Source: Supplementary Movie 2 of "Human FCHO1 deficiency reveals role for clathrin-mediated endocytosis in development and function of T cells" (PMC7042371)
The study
FCHO1 is a protein involved in the early stages of clathrin-mediated endocytosis. The authors found FCHO1 mutations in patients and tested in cell lines what the mutant proteins do.

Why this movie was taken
It is one of three comparing normal and patient-variant FCHO1. Human SK-MEL-2 cells lacking their own FCHO1 stably express a GFP-FCHO1 variant (green); clathrin light chain A is tagged with RFP at one endogenous allele (red). The supplement names the variant A34P (F-BAR domain), but the main text and figure order suggest R679P (µHD domain), so which mutant is shown is unsure. Live confocal imaging at 1 s intervals (methods: 500–950 ms). One field, shown in turn as GFP alone, RFP alone, then both combined; these are channel views, so a change of colour between sections is not an event. No clock; scale bar length not stated.

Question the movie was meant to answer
How is this FCHO1 variant distributed over time, and does its signal coincide with that of clathrin?

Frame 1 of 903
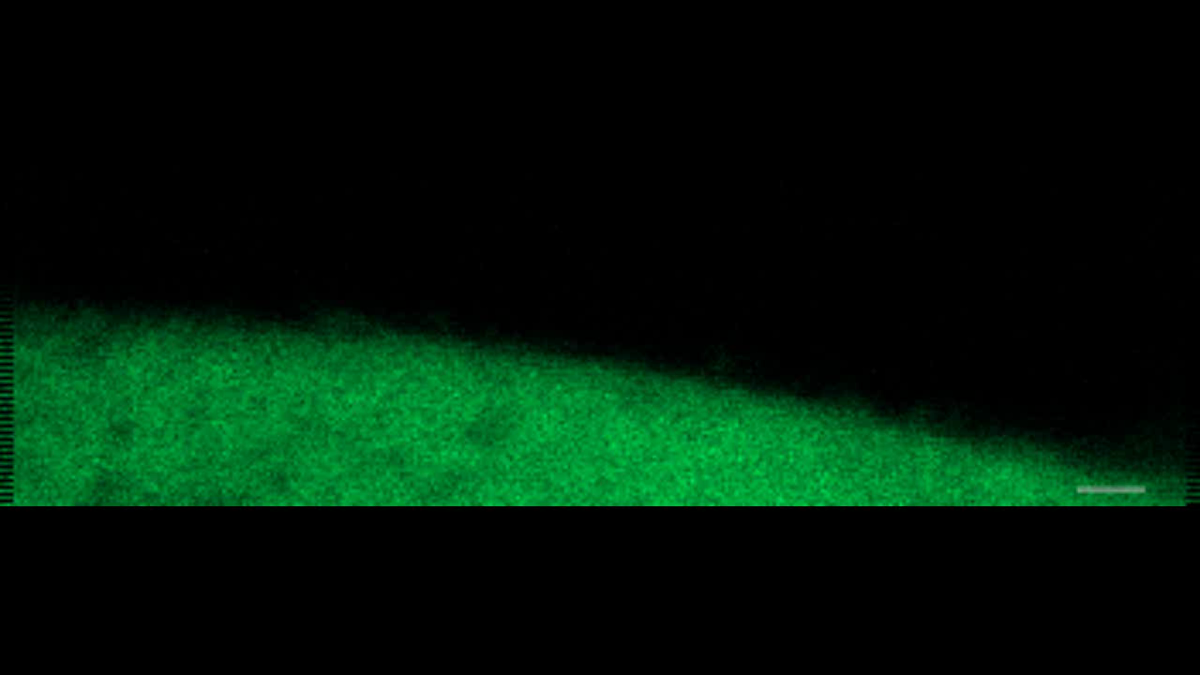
The mutant FCHO1 in this SK-MEL-2 cell is spread through the cytosol instead of being gathered at endocytic sites: GFP fills the cell almost evenly up to its margin, with only fine grain that looks like noise and no distinct spots. The few dimmer patches are probably organelles that exclude a soluble protein.

In other work, FCHO1 is among the first proteins at a nascent clathrin-coated pit. Its F-BAR domain dimerises and binds PI(4,5)P2-rich, gently curved membrane, a central linker engages and helps activate the adaptor AP-2, and the C-terminal µHD binds Eps15 and related scaffolds. AP-2 then recruits clathrin, and the pit invaginates and pinches off within a minute or so. Normal FCHO1 therefore typically appears as membrane puncta that come and go with clathrin.

Because these cells lack their own FCHO1, the movie tests whether the variant can concentrate at such sites. A defect in membrane binding (A34P) or in scaffold binding (R679P) could each leave it soluble, so this pattern does not identify the mutant. High expression, or a focal plane above the adherent membrane, could also mask puncta. Clathrin is not shown yet, so coincidence cannot be judged.

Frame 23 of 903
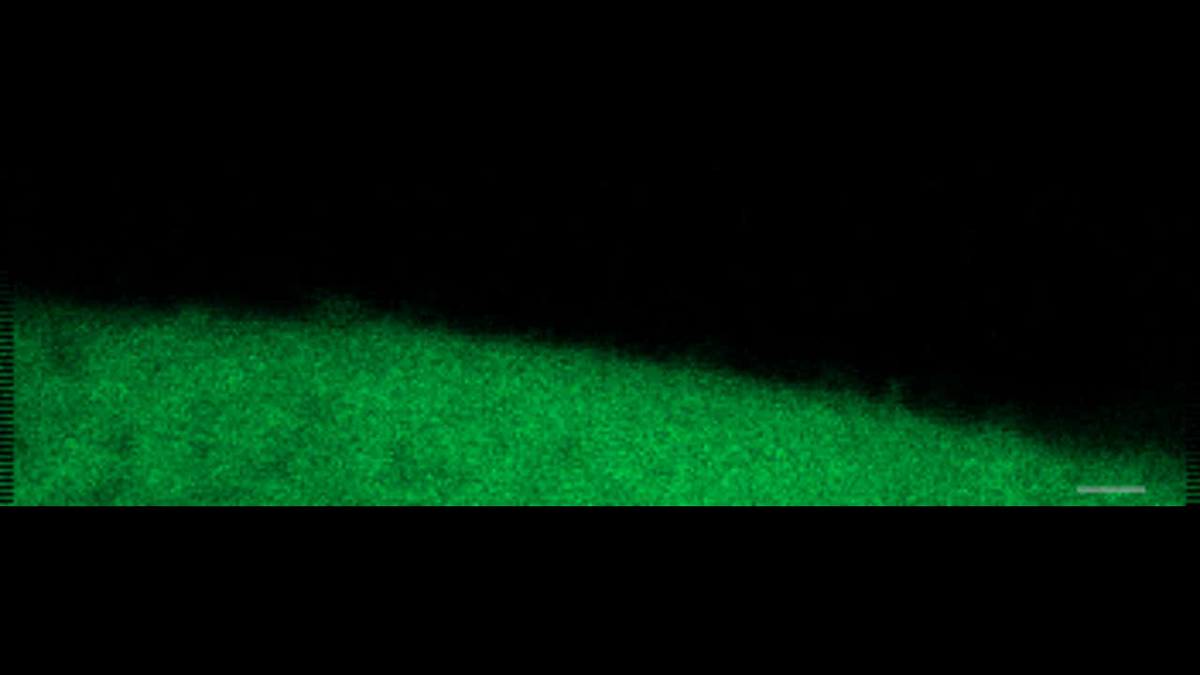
The mutant FCHO1 stays in the cytosol over these roughly 22 seconds, assuming one movie frame per 1 s acquisition, and no endocytic site gathers it visibly. A forming pit would probably hold a brighter spot in one place for many consecutive frames, but here the fine grain reshuffles each time, as expected from noise over a freely diffusing protein. The interval is shorter than many pit lifetimes, yet a stretch of membrane this size would normally carry pits at several stages, so the lack of any lasting spot strengthens the first reading.

The dim patches do change: one a short way inside the margin is distinct for the first few seconds, then fades into the surrounding cytosol by about 11 seconds, while others shift deeper in the cell. This fits organelles or vesicles moving through or out of the focal plane, displacing soluble protein.

The cell margin ruffles and also advances: from the middle to the thin end of the cell it moves outward by roughly a quarter of the scale bar, while the thicker end moves much less. Actin-driven spreading would fit this unevenness, though a change of focus on a sloping edge could mimic it. The protein shows no enrichment at the moving margin.

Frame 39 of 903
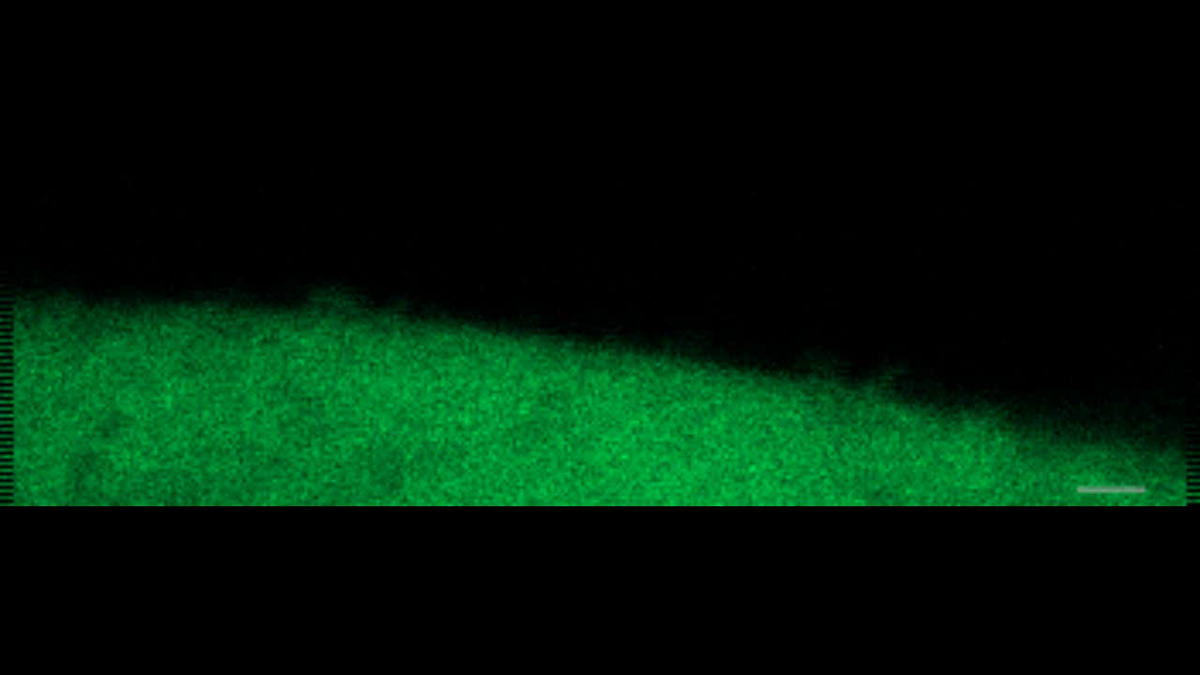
The mutant FCHO1 remains cytosolic for another 16 seconds or so, bringing the total to nearly 40. No spot appears and holds its place, either along the margin or deeper in, and the fine grain still reshuffles between neighbouring frames. The observation now approaches the lifetime of many clathrin-coated pits in other work, so it is less likely that the cell was simply caught between rounds of pit formation. Weak or very brief recruitment could still be hidden under the bright soluble pool.

The cell margin keeps moving outward, now along its whole length and by about an eighth of the scale bar, and the mutant fills the added area evenly. The dim patches continue to drift and change shape: one near the margin blurs into the cytosol, while a deeper one is at times stretched out, probably organelles moving in a protein-filled cytosol. Two small projections keep their place along the advancing margin and are dimmer than the cell body, as expected if thin protrusions simply hold less cytosol. The variant therefore seems to follow cell volume, with no sign of preference for curved membrane.

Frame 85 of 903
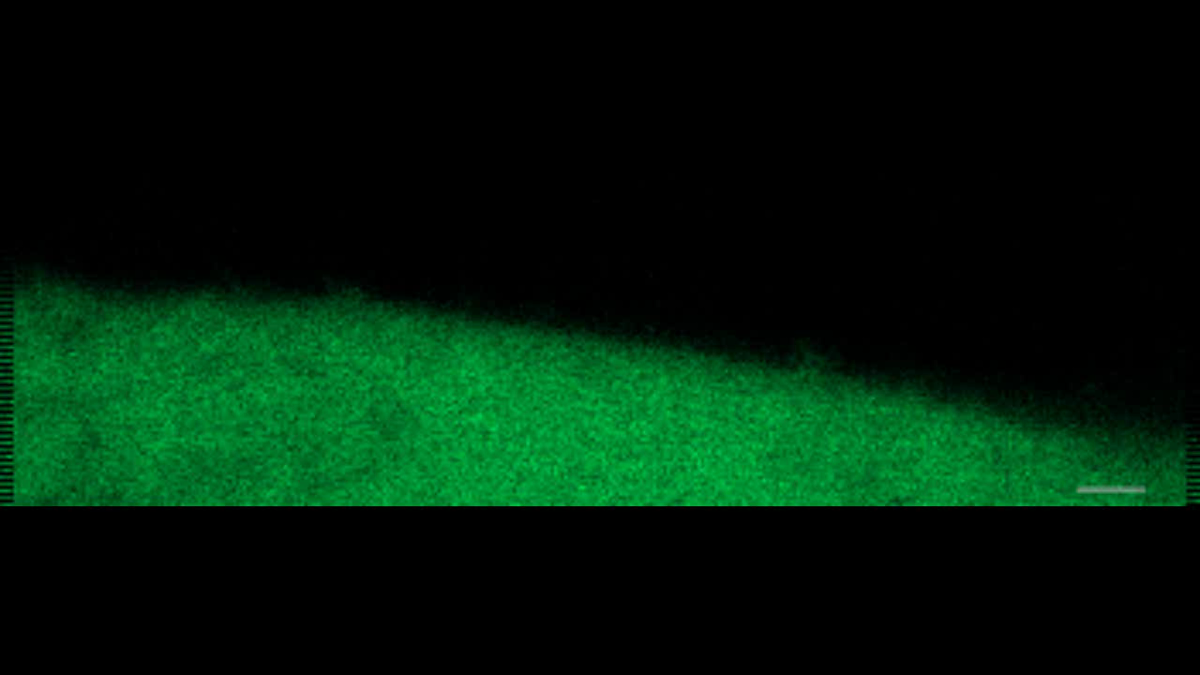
The mutant FCHO1 is still cytosolic after another 46 seconds or so, about 84 in total. No GFP spot forms and holds its place across the interval, even though the observation now exceeds the lifetime of many clathrin-coated pits in other work. Failed or very weak recruitment is now more likely than a gap between rounds of pit formation, though high expression or focal plane could still hide puncta.

The cell margin is more active than before. It creeps outward a short way at one end of the visible edge. One small projection there sharpens to a point and then subsides, and one of the paired projections farther along flattens while its neighbour persists. Actin-driven protrusion is a likely cause, although slight cell or focus drift could contribute. The protein fills these changing structures only dimly, without concentrating on their curved membrane, so it still behaves like a volume filler. Dim patches near the margin and deeper in keep shifting, consistent with organelles displacing it.

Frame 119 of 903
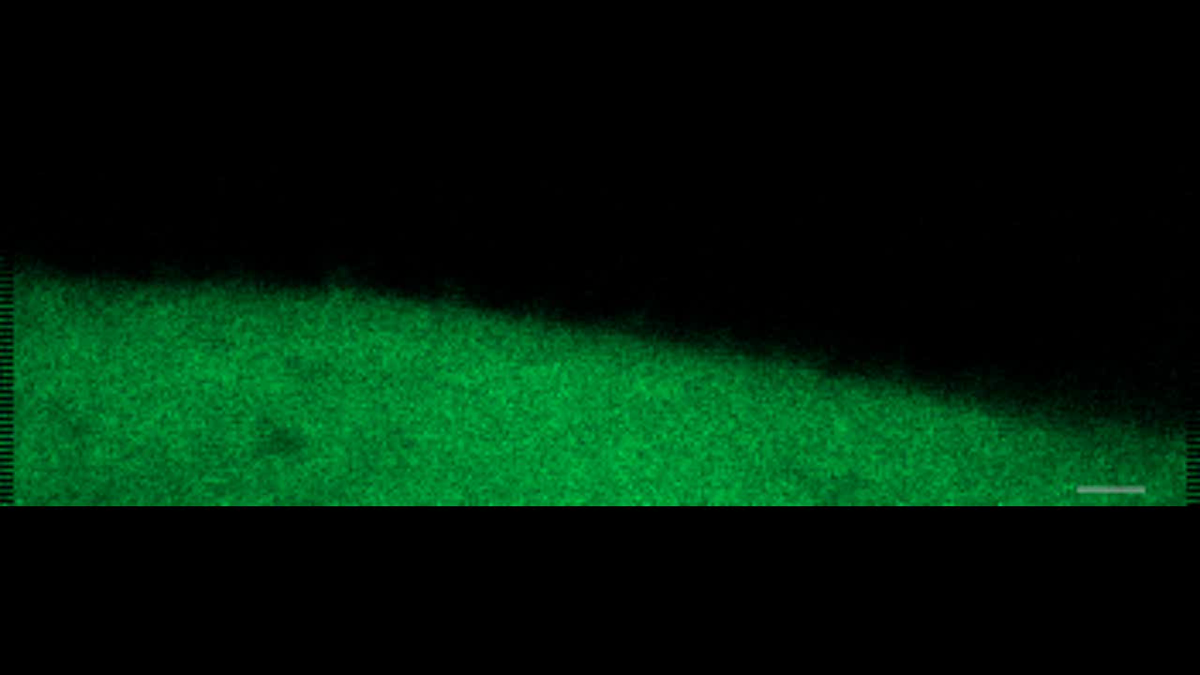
The mutant FCHO1 is still soluble after another 34 seconds or so, nearly two minutes in total, and no GFP spot forms and stays put. Several rounds of pit formation would normally fit in this time, so the variant either is not recruited to endocytic sites or is recruited too weakly to show over the cytosolic pool. This view cannot show whether the cell is still making pits, so the defect cannot yet be assigned to FCHO1 recruitment rather than to pit formation itself.

At the margin, the distinct projection farther along the edge sinks back within about 20 seconds. Another, nearer the opposite end, stands up more narrowly for a while and then shrinks. Local actin turnover could drive both, and the protein stays dim in each. Deeper in, a diffuse dim area tightens into a sharper patch over the last 10 seconds or so, probably an organelle moving into the focal plane and excluding the protein.

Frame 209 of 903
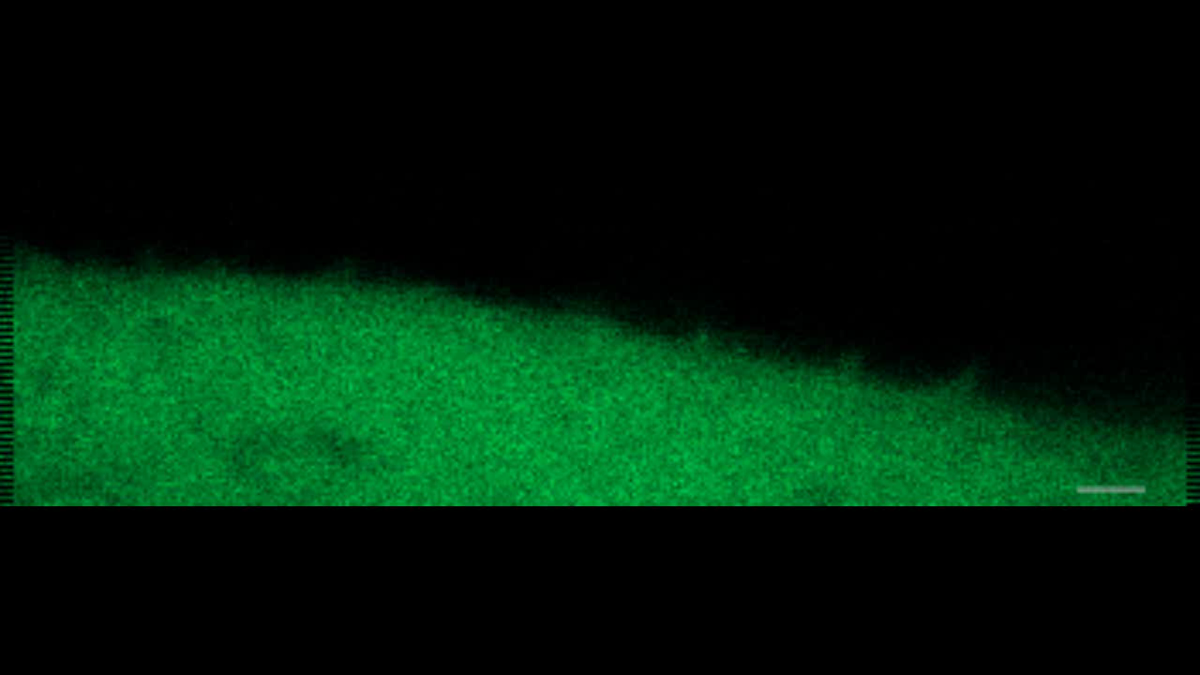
The mutant FCHO1 stays soluble for another 90 seconds or so, about three and a half minutes in total, and still no GFP spot forms and holds its place. That is long enough for pits to form and turn over repeatedly, so failed or very weak recruitment remains the best reading, though whether pits are forming still awaits the clathrin channel.

The margin now gives a longer test of curved membrane. Near the thin end of the cell, a projection rises within about 15 seconds, leans over and lengthens, and persists as a pointed protrusion, probably supported by actin. The mutant enters it but stays dimmer than in the cell body. The margin is nearly still for about a minute, then moves outward in the last half-minute, from the thicker end to the middle but hardly at all near the thin end; spreading could do this, though focus could contribute.

Deeper in, the sharp dim patch breaks up, and a broader, elongated one takes shape nearby, probably organelles rearranging and displacing the protein.

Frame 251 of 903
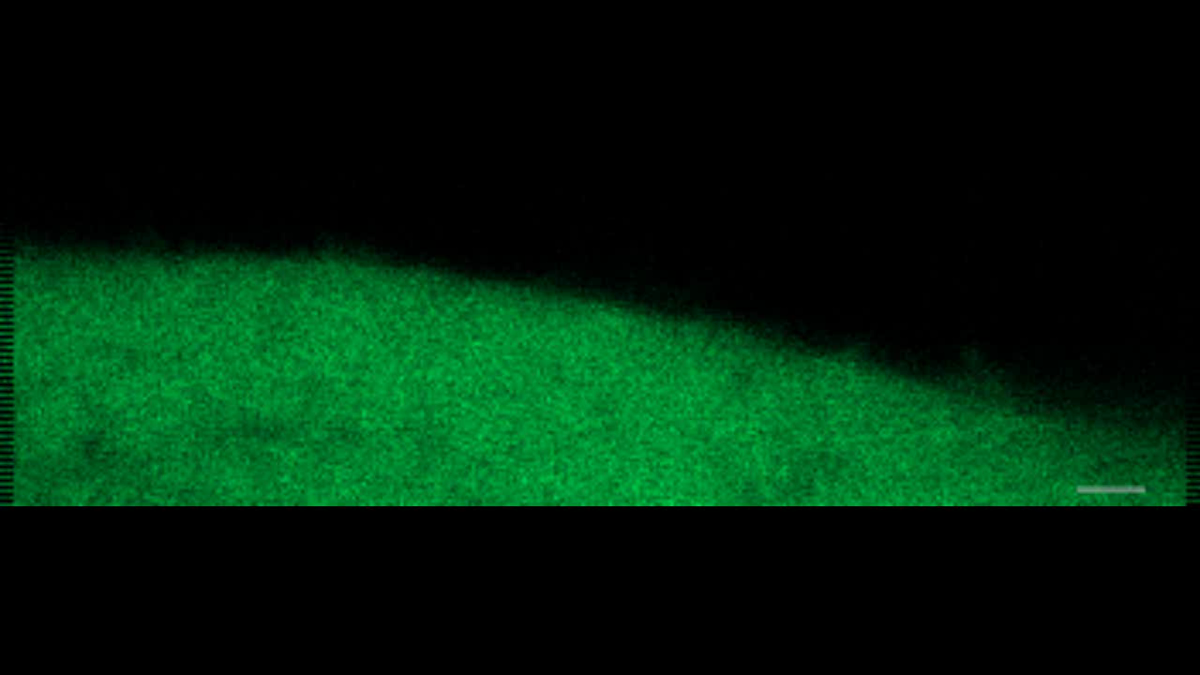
The cell probably pushes its margin outward over these 42 seconds or so, and the mutant FCHO1 simply flows into the new space. The advance is gradual and uneven: the middle of the visible edge bulges most, while the stretch near the pointed protrusion hardly moves. That unevenness makes pure sideways drift less likely than in the last interval, although a slight change of focus on a sloping cell edge could still mimic it. Actin assembly behind the membrane is a likely driver.

As the edge advances it becomes smoother. A small mid-edge projection is absorbed, its neighbour flattens, and the pointed protrusion shrinks to a faint stub. The variant is not left concentrated at any of these sites, so it still follows cell volume rather than membrane shape.

No GFP spot holds its place in just over four minutes in total. Deeper in, the elongated dim patch thins and fades, and another sharpens nearer the opposite end, probably as organelles move.

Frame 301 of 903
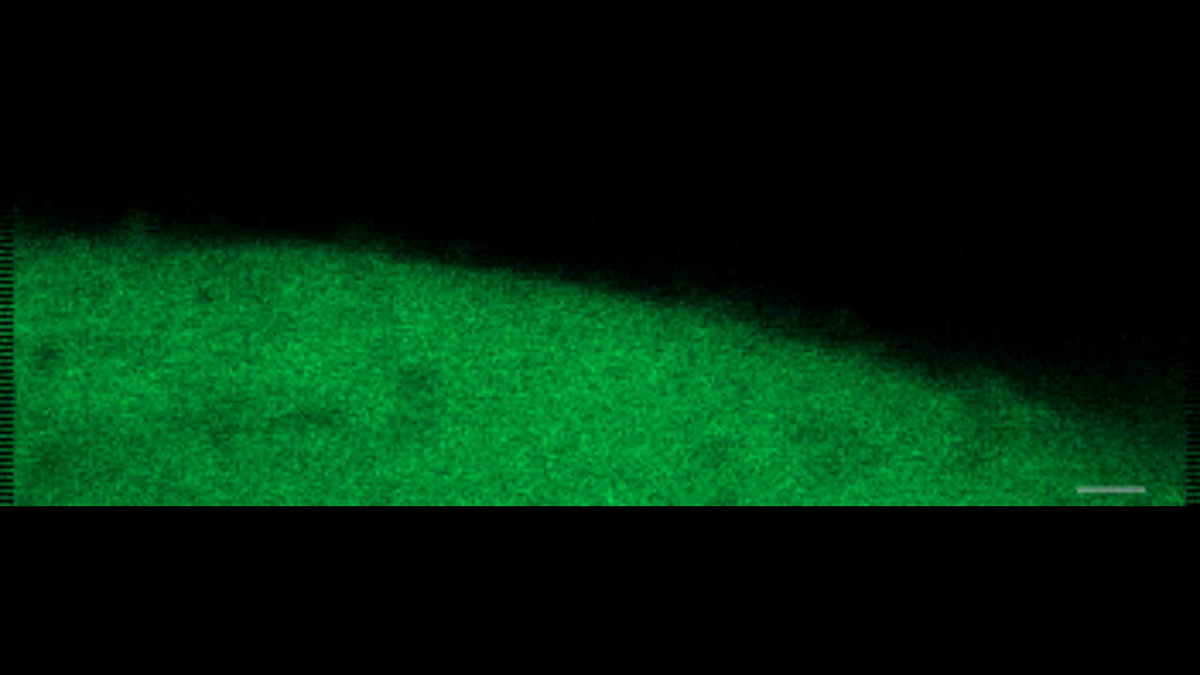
The mutant FCHO1 remains a soluble, cytosolic protein after another 50 seconds or so, about five minutes in total, and still no GFP spot forms and holds its place. If the three channel views are equally long, this completes the GFP series: across the full recording, the variant never visibly gathers at an endocytic site. Whether clathrin-coated pits form without it is the question for the RFP view.

The cell margin moves outward again, mostly in the first 35 seconds and unevenly: the thicker end advances by about a quarter of the scale bar, the middle somewhat less, and the extreme thin end hardly at all. A simple sideways drift would move all of it alike, so spreading is more likely, although a focus change on the sloping edge remains possible. The stub of the former pointed protrusion merges into the edge, while a small projection near the thicker end becomes more distinct but stays dim.

Deeper in, a rounded dim patch appears in the last 10 seconds or so, probably an organelle entering the focal plane and displacing the protein.

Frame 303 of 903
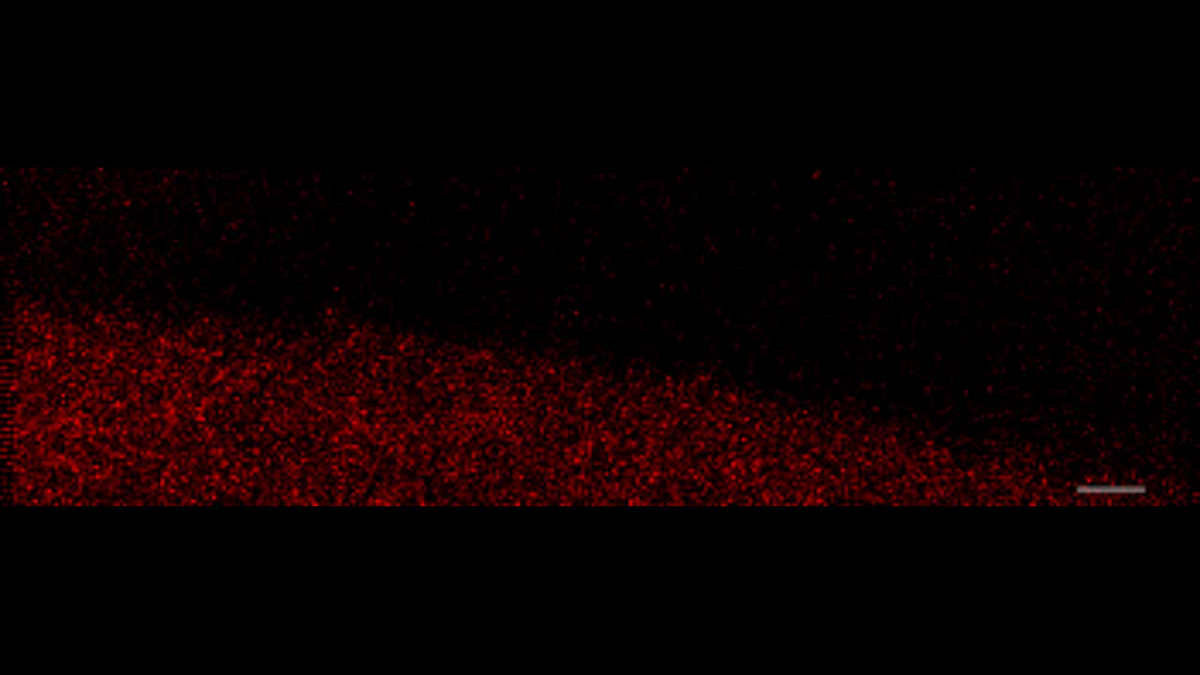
The view now switches to clathrin, and at this first look clathrin light chain is scattered through the cell without a clear array of coated pits. The RFP signal is coarse and grainy up to the margin, with isolated specks outside the cell too, so a single bright grain could be detector noise; a real pit should hold its place over many frames.

The cell has not retracted. Its lower margin resembles the early GFP views, so the recording has probably restarted, supporting the idea that each channel covers the same five minutes or so.

Cells keep a soluble pool of clathrin triskelia alongside assembled coats, and tagging one endogenous allele gives only modest signal, which probably explains the dim, noisy view. If lasting clathrin spots emerge, pits are forming without visible recruitment of the variant. If none do, either pit formation is impaired or the focal plane misses the adherent membrane, and the missing GFP spots would say less about FCHO1 itself.

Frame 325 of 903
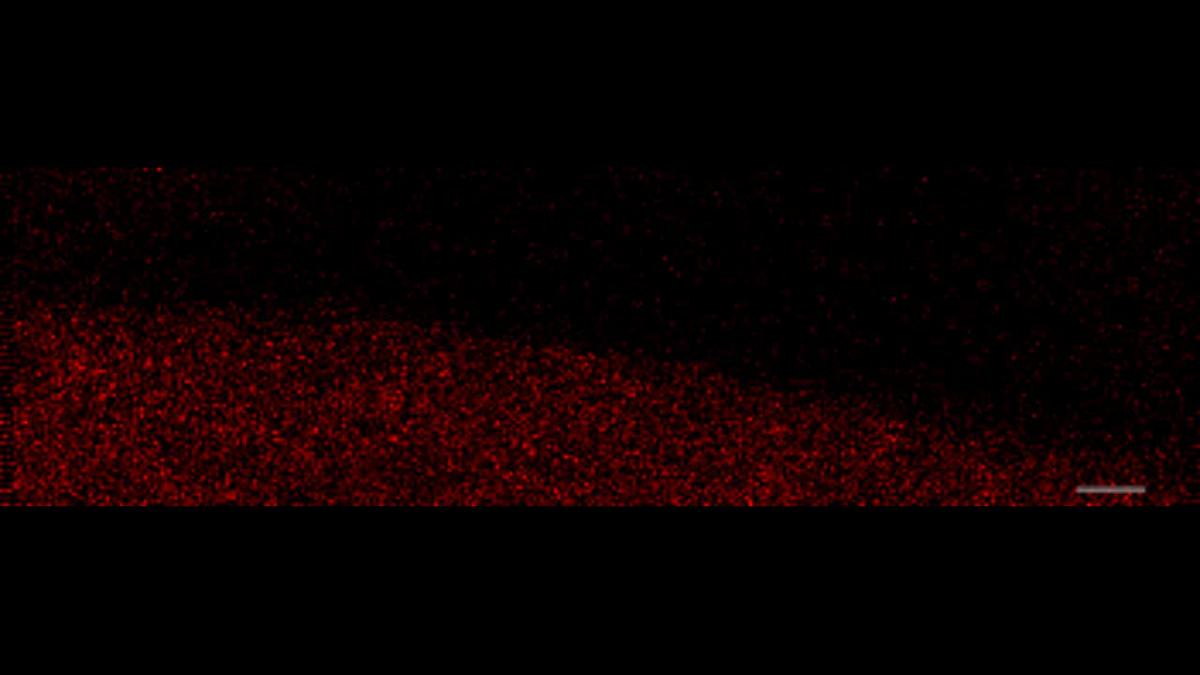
Clathrin does not visibly assemble into lasting coats over these 22 seconds or so. Clathrin light chain is spread through the cell as coarse grain, most of which reshuffles between views. One cluster a short way inside the margin may be more than noise: it is roughly a third brighter than its surroundings for the first 5 seconds or so, then is lost. It lies where the GFP series showed a dim, organelle-like patch at the same time, so a clathrin-bearing endosome or carrier leaving focus fits better than a pit, which usually holds its place for tens of seconds.

The margin moves outward as it did early in the GFP series, more toward the thin end than at the thicker one, and clathrin haze follows.

In other work, HeLa cells lacking both FCHO1 and FCHO2 keep clathrin coats, but abnormal, clustered ones (PMC4215538), and FCHO2 can partly substitute for FCHO1. A complete absence of pits would therefore be surprising. More probably, coats are present but too faint above soluble triskelia and noise, with only one allele tagged, or the focal plane misses the adherent membrane. Either would weaken the GFP result: without visible clathrin sites, the even FCHO1 signal shows a large soluble pool but cannot prove failed recruitment to pits.

